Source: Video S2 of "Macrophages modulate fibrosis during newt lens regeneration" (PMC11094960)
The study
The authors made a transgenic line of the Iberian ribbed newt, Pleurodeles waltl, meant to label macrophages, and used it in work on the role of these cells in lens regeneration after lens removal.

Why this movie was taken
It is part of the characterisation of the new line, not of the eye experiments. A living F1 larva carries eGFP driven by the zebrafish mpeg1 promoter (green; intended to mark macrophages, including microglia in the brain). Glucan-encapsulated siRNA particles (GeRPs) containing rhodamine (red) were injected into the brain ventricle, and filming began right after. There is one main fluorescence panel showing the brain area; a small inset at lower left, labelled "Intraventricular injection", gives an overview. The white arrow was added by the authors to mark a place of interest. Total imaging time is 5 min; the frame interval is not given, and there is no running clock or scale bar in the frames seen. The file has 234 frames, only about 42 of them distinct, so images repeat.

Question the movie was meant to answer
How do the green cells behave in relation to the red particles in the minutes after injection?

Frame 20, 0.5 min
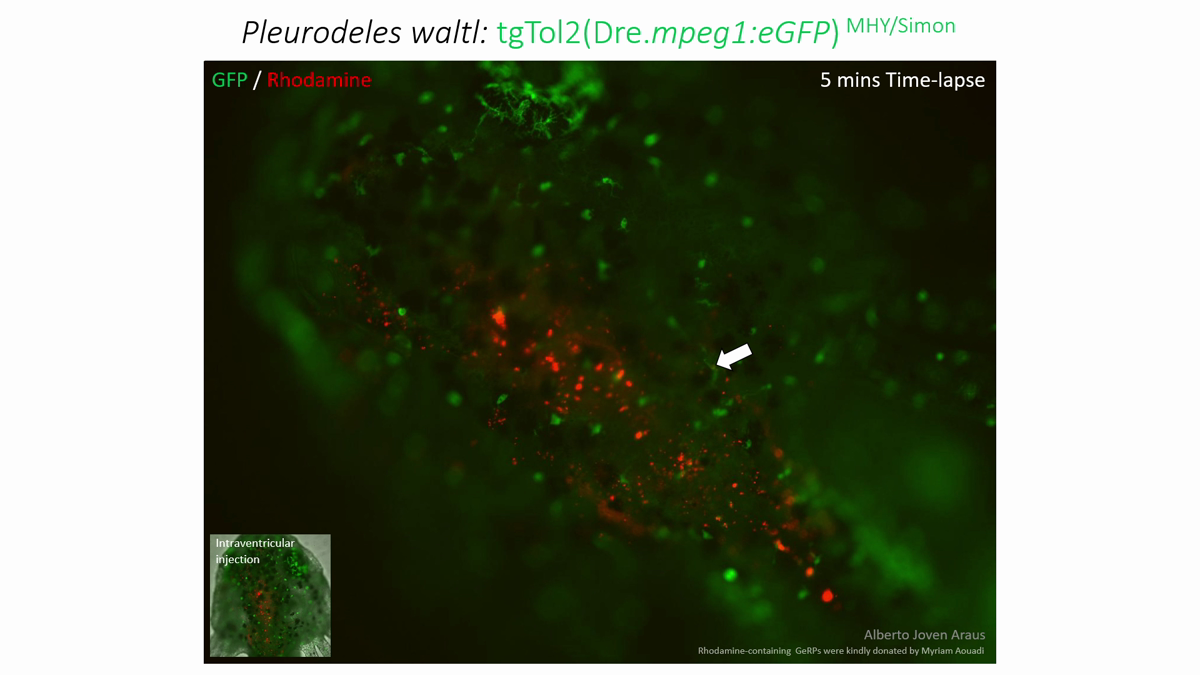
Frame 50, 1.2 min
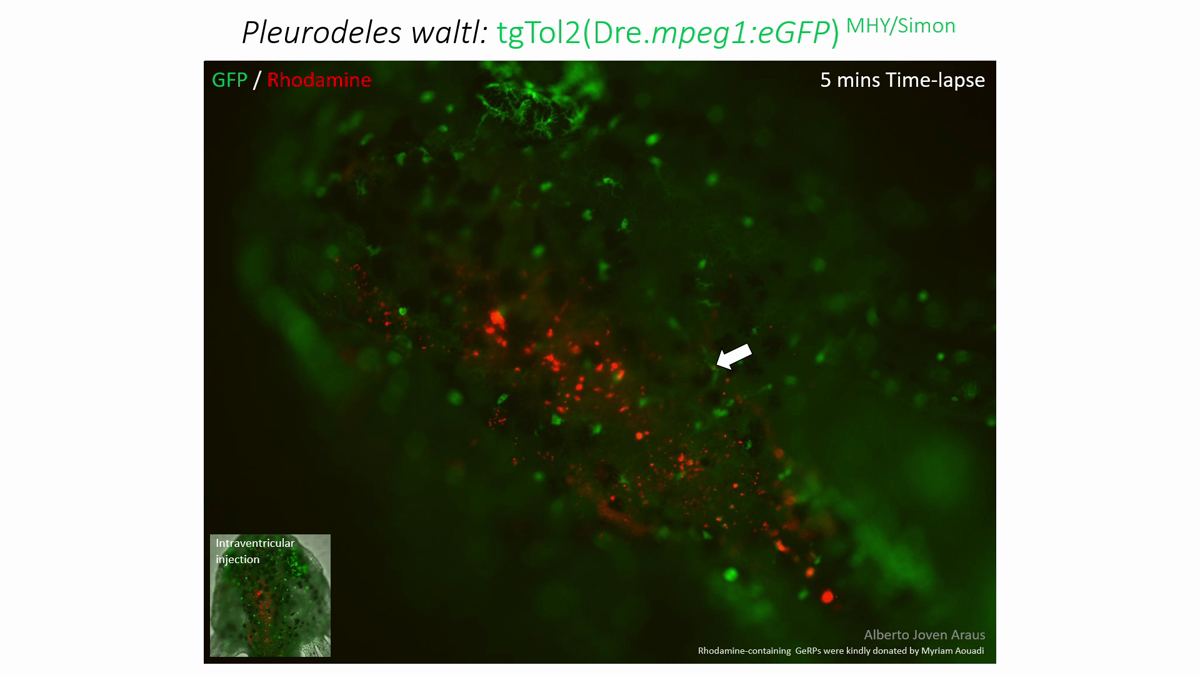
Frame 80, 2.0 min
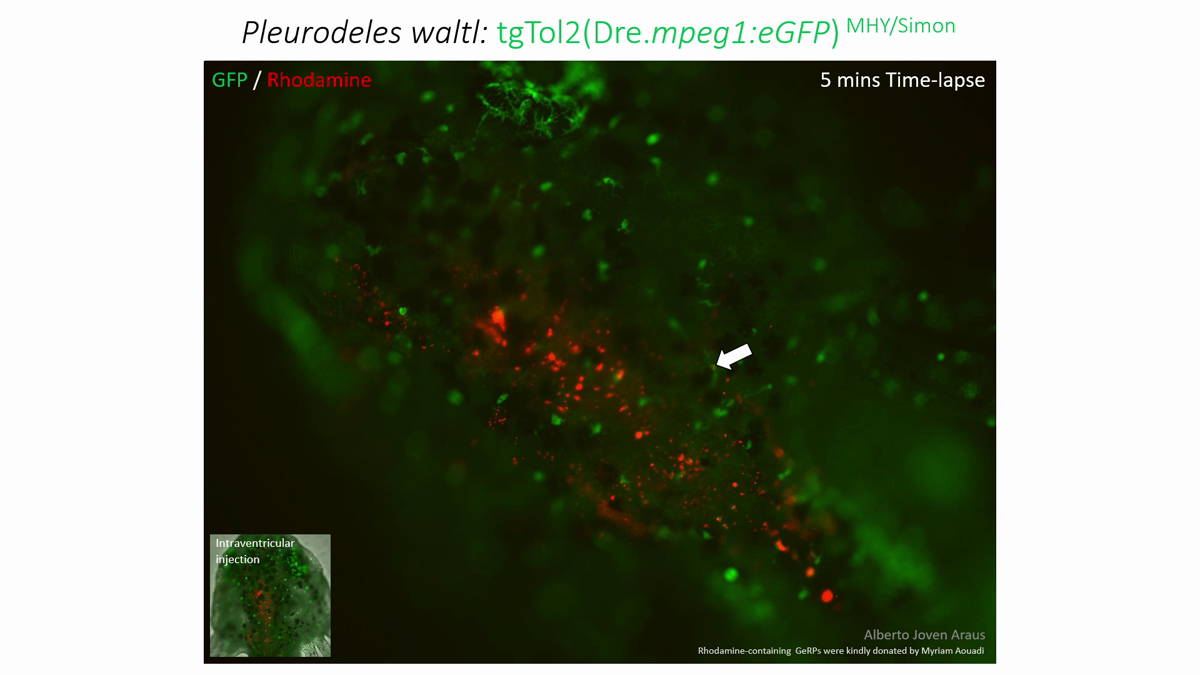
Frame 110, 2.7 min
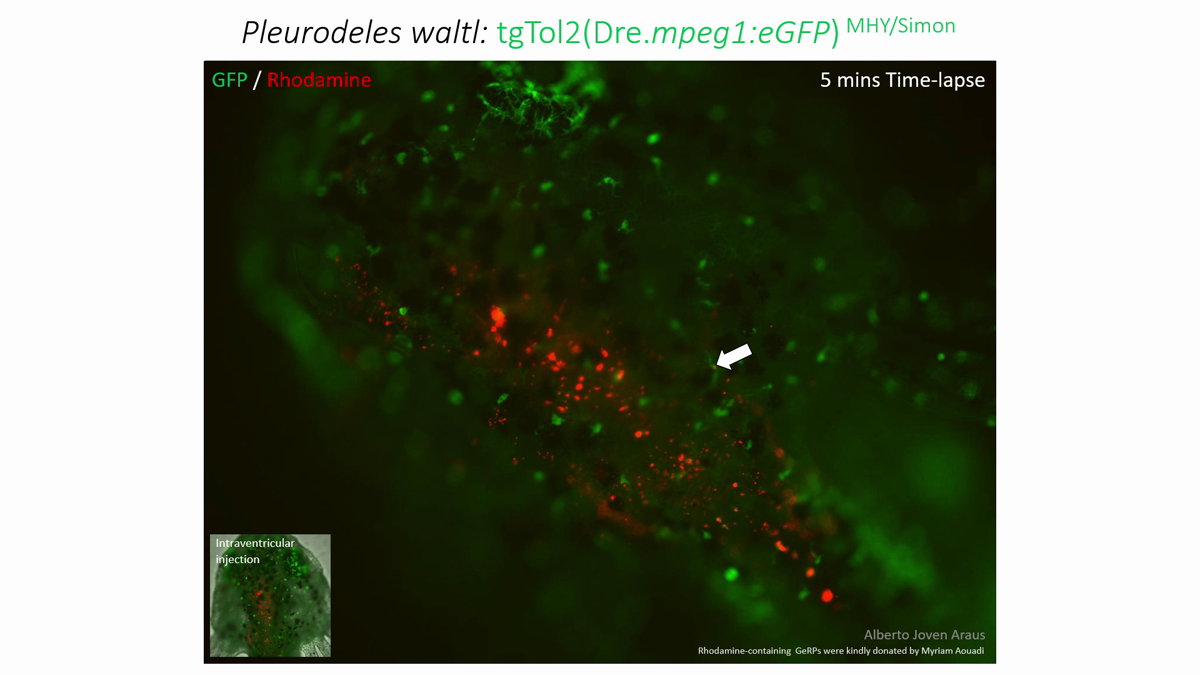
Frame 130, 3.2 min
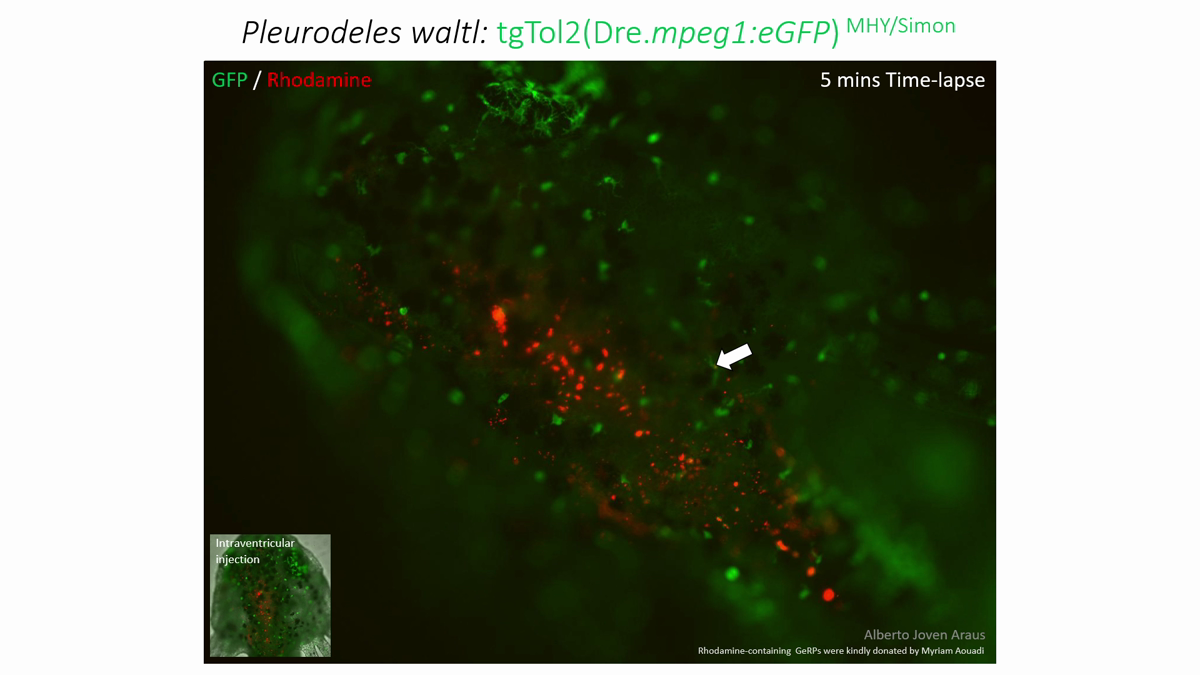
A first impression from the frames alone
The loose clump ends as a compact core with a single tail, centred on a fixed GFP-positive body. Seen: at the start the clump is broad and irregular and only borders a dim GFP-positive body. Its core then shifts onto that body, the signal there becomes mixed, and loose lobes that fan out near 1.9-2.0 min are later replaced by a compact core with one short tail from about 3.5 min to the end. A gap is left between the clump and the central puncta. Inference: the GFP-positive body may anchor the particles and gather them, perhaps by adhesion or by forming a phagocytic cup at one site. Earlier notes treated this mainly as fluid sway around a fixed point, but sway alone does not predict lasting compaction over a labelled cell. Sticky glucan shells aggregating, or a depth coincidence, remain good alternatives.

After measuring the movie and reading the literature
Particle clump slides over one fixed green cell
In one newt larva's brain, one clump of injected red particles that starts beside a faint green cell lies over it in projection five minutes later, but it does not end tighter, most other green cells gain no red, and whether the cell holds the clump is untested.

What cannot be tested comes first. This is one clump in one larva, filmed without depth, without macrophage depletion and without inert beads. Whether the green cell touches or holds the clump is unknown.

What is seen: the large red clump starts beside a faint green body and ends over it in projection. Only 20 distinct images exist after the opening fade, and the last 34 frames are one held image. The green body stays within half a pixel while the separation falls from about 9.8 to 1.7 px. Bright red covers 7% of the green footprint at first and 81% at the end. The mixed colour includes real GFP light, since most equally bright GFP-free spots carry little green. No random red-bordering footprint of 1,471 gains as much, though no other clump is as large.

The word "compact" needs correcting. Spread rises mid-movie and then returns close to its start (6.5, 8.4, 6.8), and area and solidity match at both ends. Red total ends between 1.00 and 1.31 times its start depending on the window, so a small gain is possible. What lasts is position, a single tail and overlap.

Do green cells gather particles here? Among 27 green bodies in the band, 2 gain clear red, and the same 2 among the 14 with red nearby. Green in this footprint is flat, with no visible cup. More than half of the movement comes in one interval, the one with the largest red change across the field, which suggests fluid settling after injection. The green body is blurred while grains over it look sharp, which fits different depths but does not prove it.

Does it hold the clump? The other large cluster breaks up, which first seemed to favour tethering. Counting all 13 clusters weakens that: 5 of 5 near green persist and so do 6 of 8 away from green (p = 0.49). Against passive transport, the later approach is slow, one-way and lasting. Video S3 shows no gathering.

The nearest paper is the source itself, which reports early encapsulation and uptake at 20 h, and shows what looks like this clump beside a green patch in Fig 1D. The statistics file has nothing on it. Bead flow and aggregation in ventricles and clumping of glucan particles are known. I judge passive transport with overlap most likely (65%), adhesion next (20%), active gathering unlikely (8%). Optical sections over the same minutes would decide.

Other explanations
1. Adhesion or tethering to the GFP cell without active gathering (about 20%). For: core stays over the body about 4.5 min; the large cluster near (556,368) breaks up (largest piece 0.89 -> 0.30); GeRPs are inside eGFP+ cells at 20 h. Against: persistence near GFP is 5 of 5, away from it 6 of 8, not distinguishable; no depth.
2. Active gathering or a phagocytic cup (about 8%). For: steady rise of red over the footprint and a 1.31-fold red total in one window. Against: no net compaction, flat green, 12 of 14 GFP bodies with red nearby do not gain. A thin cup could be missed.
3. Clumping of sticky shells on their own, with overlap by chance: compatible with the best explanation and not separated from it.
4. Focus change or tissue drift alone (about 5%). Against: drift is about 1-3 px, core moves about 7.9 px, nearby grains and the GFP body do not make the first jump.
5. Bleed-through as the main cause of mixed colour: rejected. Small remaining percentage: other causes.

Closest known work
Nearest: PMC11094960 (source, opened by passages plus Fig 1). Same animal and experiment; reports rapid encapsulation and uptake at 20 h in general. Left as new: only the description of one clump moving over one GFP body.
PMC3350447 (opened by passages): 3-6 um beads in Xenopus larval ventricles move with CSF flow, 'often aggregate' without BSA, and small beads adhere to cilia. Same kind of motion and stickiness; no macrophage label.
PMC10865028 (opened by passages): whole glucan particles are sonicated to declump, and larger aggregates fail to drive Dectin-1 internalization. Same particle class, not brain.
PMC3195348 (opened by passages): glucan particles for receptor-mediated macrophage uptake; no live brain imaging.
PMC4992281 (opened by passages): phagocytes after hindbrain ventricle injection of bacteria in zebrafish; recruitment over time, not clump capture.
PMC7757732 (search abstract only): GeRPs taken up by cardiac macrophages in vivo.

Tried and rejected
Bleed-through as main source of mixed colour (rejected). Drift as cause of the shift (rejected). Net compaction (not found; the same spread measure detects the break-up of the other cluster). Green recruitment or cup (not found; weak signal, thin cup could be missed). Red gain at other GFP bodies (2 of 27). Clusters near GFP persisting more than clusters away (5 of 5 against 6 of 8, p = 0.49); the groups use an after-the-fact green cut (11 or more against 6 or less) and persistence means at least half-way kept, end/start red total above 0.8. First close-ups were centred too low and not used for the clump. A check ran out of memory.

